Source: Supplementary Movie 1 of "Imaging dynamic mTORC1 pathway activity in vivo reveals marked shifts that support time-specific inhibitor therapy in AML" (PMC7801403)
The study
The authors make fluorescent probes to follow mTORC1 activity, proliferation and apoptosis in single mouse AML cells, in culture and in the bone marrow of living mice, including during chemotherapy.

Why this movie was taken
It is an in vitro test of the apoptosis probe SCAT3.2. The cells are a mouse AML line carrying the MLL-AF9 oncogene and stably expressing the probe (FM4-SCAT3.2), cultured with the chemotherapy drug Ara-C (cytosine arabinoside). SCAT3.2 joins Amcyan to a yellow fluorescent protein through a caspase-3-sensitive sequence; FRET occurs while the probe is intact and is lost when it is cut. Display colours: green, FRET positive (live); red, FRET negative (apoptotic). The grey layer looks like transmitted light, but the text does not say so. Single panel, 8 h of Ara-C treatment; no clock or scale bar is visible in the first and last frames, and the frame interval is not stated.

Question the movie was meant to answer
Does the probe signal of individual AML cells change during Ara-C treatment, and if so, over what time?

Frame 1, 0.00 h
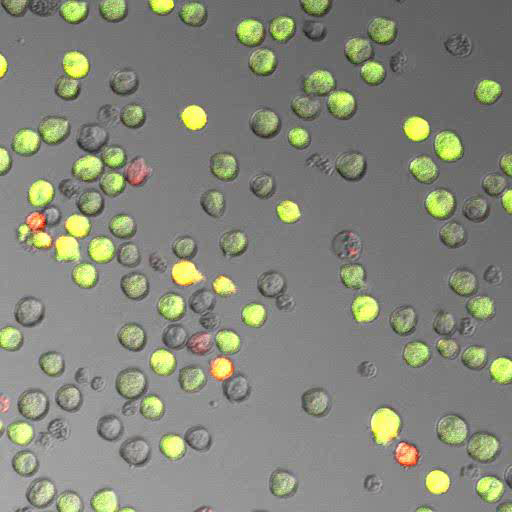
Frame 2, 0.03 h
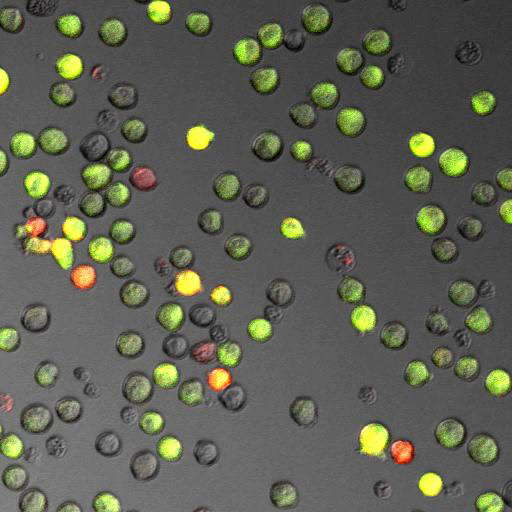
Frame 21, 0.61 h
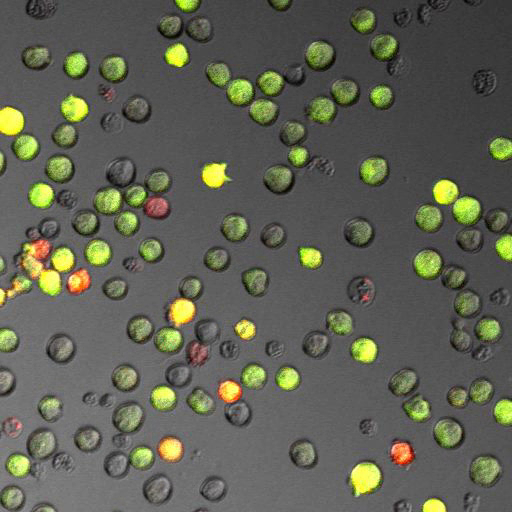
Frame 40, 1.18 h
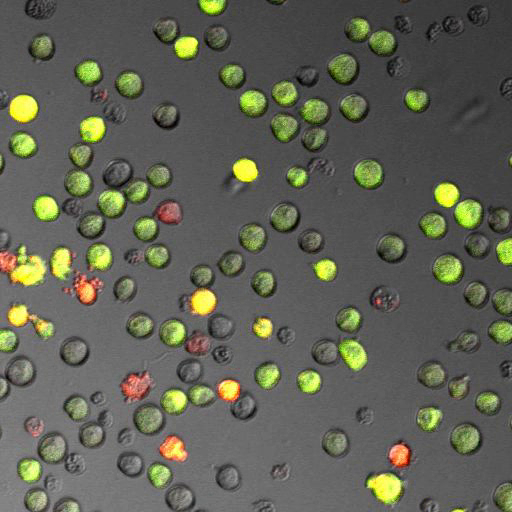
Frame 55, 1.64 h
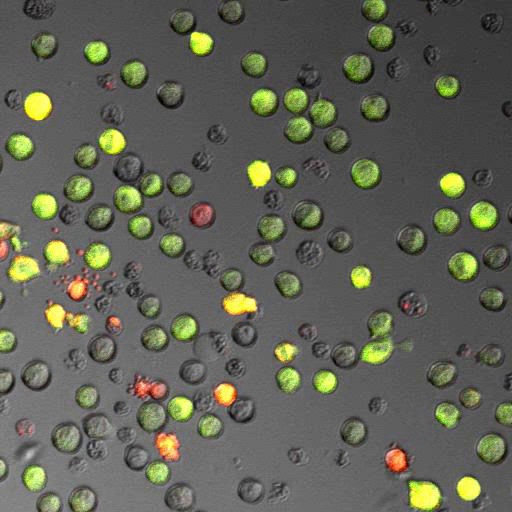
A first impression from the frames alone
A FRET-negative blast changes shape, separates from its group and stays intact for about 7 h before breaking up. Frames: the cell is FRET-negative from the start. It is angular at 0.00 h, round at 0.03 h, carries a short point at 0.21 h and again near 1.18 h, then rounds up. Its distance from the large probe-free blast grows steadily to several cell diameters. Only from about 7.3 h does it become lobed and fragment. Thirteen tracked switchers mostly blebbed 9-26 min after the first FRET shift. Established: limited mitochondrial permeabilization can give caspase activity without death, and blebbing normally needs cleaved ROCK1. Inference: this may be a living, possibly motile cell that survived an earlier caspase episode with its probe already cut, then died in a second event. If so, FRET-negative does not always mean dying. Drift could explain some of the separation, and a probe expressed without a working FRET partner could explain the signal.

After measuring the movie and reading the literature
One "dead-coloured" leukemia cell stayed whole seven hours
One leukemia cell whose death sensor read "dead" from the first image kept changing shape and stayed whole for about seven hours before it broke up; a faulty sensor is the likeliest reason, but the movie cannot rule out a cell that had survived an earlier start of cell death.

The observation holds for one cell in one movie. A blast at the edge of the upper-left group is red, meaning FRET-negative, in the first image and stays red. It looks like its smooth living neighbours, is angular or pointed at several times and rounds up between them. It stays compact until about 7.0 h, then elongates, becomes lobed and fragments between 7.15 and 7.7 h. It ends about twice as far from the probe-free blast as it began, in steps. Much of that path is field drift. In one of five time windows it outran all 29 linked cells; in the other four it was ordinary, and one of 23 objects tracked in transmitted light went farther sideways. Active migration is unproven.

What red means here is untested. No file allows mVenus to be excited alone, and there is no viability stain or untreated movie. The switchers I viewed broke down within a few images, so seven intact hours are unusual. The first reader proposed an earlier, survived caspase episode. An alternative is a sensor with Amcyan but no working mVenus, which would look FRET-negative in health. At equal red, this cell has less green (0.5 +/- 1.4) than the mean of each of 21 other red-biased objects, including the best-matched switcher at 4.3. No green returned in seven hours, and red did not jump at break-up.

Two measurements count against that alternative. Green falls with brightness, and by that trend the cell is only about 1.1 SD low. The ghosts of three formerly red cells also read zero green. Cut probe can therefore look green-free, by leakage after lysis or by display clipping. This cell had not lysed, so a faulty sensor remains the leading single reading, at about 45%. Past or sustained sublethal cleavage in a living cell together get about 30%. A committed cell that fragmented late stays possible, since one compact orange cell kept its outline for eight hours.

The paper shows what appears to be this cell in Supp. Fig. 5b without comment and reports no apparent recombination with Amcyan. Fig. 4 has no data on this probe. Donor-only cells in viral FRET lines and survival of caspase activity in other cells are both known. What remains is narrow: one red cell stayed intact and changed shape for seven hours, so the red colour by itself did not predict imminent break-up in this cell.

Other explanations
A. Survivor of an earlier transient caspase episode with cut probe, dying in a second event: about 15%. For: intact, shape-changing, late fragmentation; green-free colour possible with cut probe. Against: no onset seen; no green recovery in 7 h, though synthesis may be low.
B. Sustained sublethal caspase or other DEVD-cleaving activity in a living cell: about 15%. For: explains no green recovery and no red jump. Against: no direct evidence; the intact matched switcher kept some green.
C. Already committed or dead, fragmenting late: about 15%. For: a bright orange cell stays round and red-biased for 8 h, so an intact outline does not prove life. Against: that cell is compact and stays put (median corrected step 2.9 vs 5.9 px); the target shows points, blast texture and late break-up.
D. Autofluorescence, another cell type, or mVenus quenching: about 10%. Against: probe-free blasts show no comparable red.
E. Separation by drift or passive carriage (compatible with A-D): drift accounts for over half of the raw x path. The 1.5-2.9 h excursion exceeds linked neighbours, but one DIC object went farther, so active migration is unproven.

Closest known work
Nearest: PMC4542544 (opened). Retroviral or lentiviral FRET sensors often give cells expressing only donor or acceptor; a coral TFP-YFP pair was free of recombination. Same: the donor-only idea in a virally made line. Left as new: one candidate with a coral-derived Amcyan donor, followed to break-up, unproven.
PMC9942801 (opened): HeLa cells survive directly induced caspase-3; 51% of reporter-positive cells alive at 20.5 h post-wash. Differs: activation was induced and observed, gain-of-signal reporter.
PMC4352766 (opened): minority MOMP gives sublethal caspase activity with clonogenic survival. Differs: activation and regrowth were tested.
PMC4154796 (opened): stable CFP-YFP caspase sensor for drug potency; passages read do not address donor-only cells.
PMC5655817, PMC10290709 (not opened, search hits): anastasis, including after chemotherapy.

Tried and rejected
My first claim that missing green makes donor-only about 65% likely: lowered to 45% after the brightness trend and ghost test. The second red starter as independent support: its G is about 1 at R 49-54, but it was already dying and ghosts look alike, so it counts little. First-pass tracker clipped the centroid at frames 50-64; redone. Orange cell as a second living FRET-negative case: compact, stays put. In vivo movies as controls: too crowded. Literature searches for AML caspase survivors and donor-only DEVD populations: no direct match.

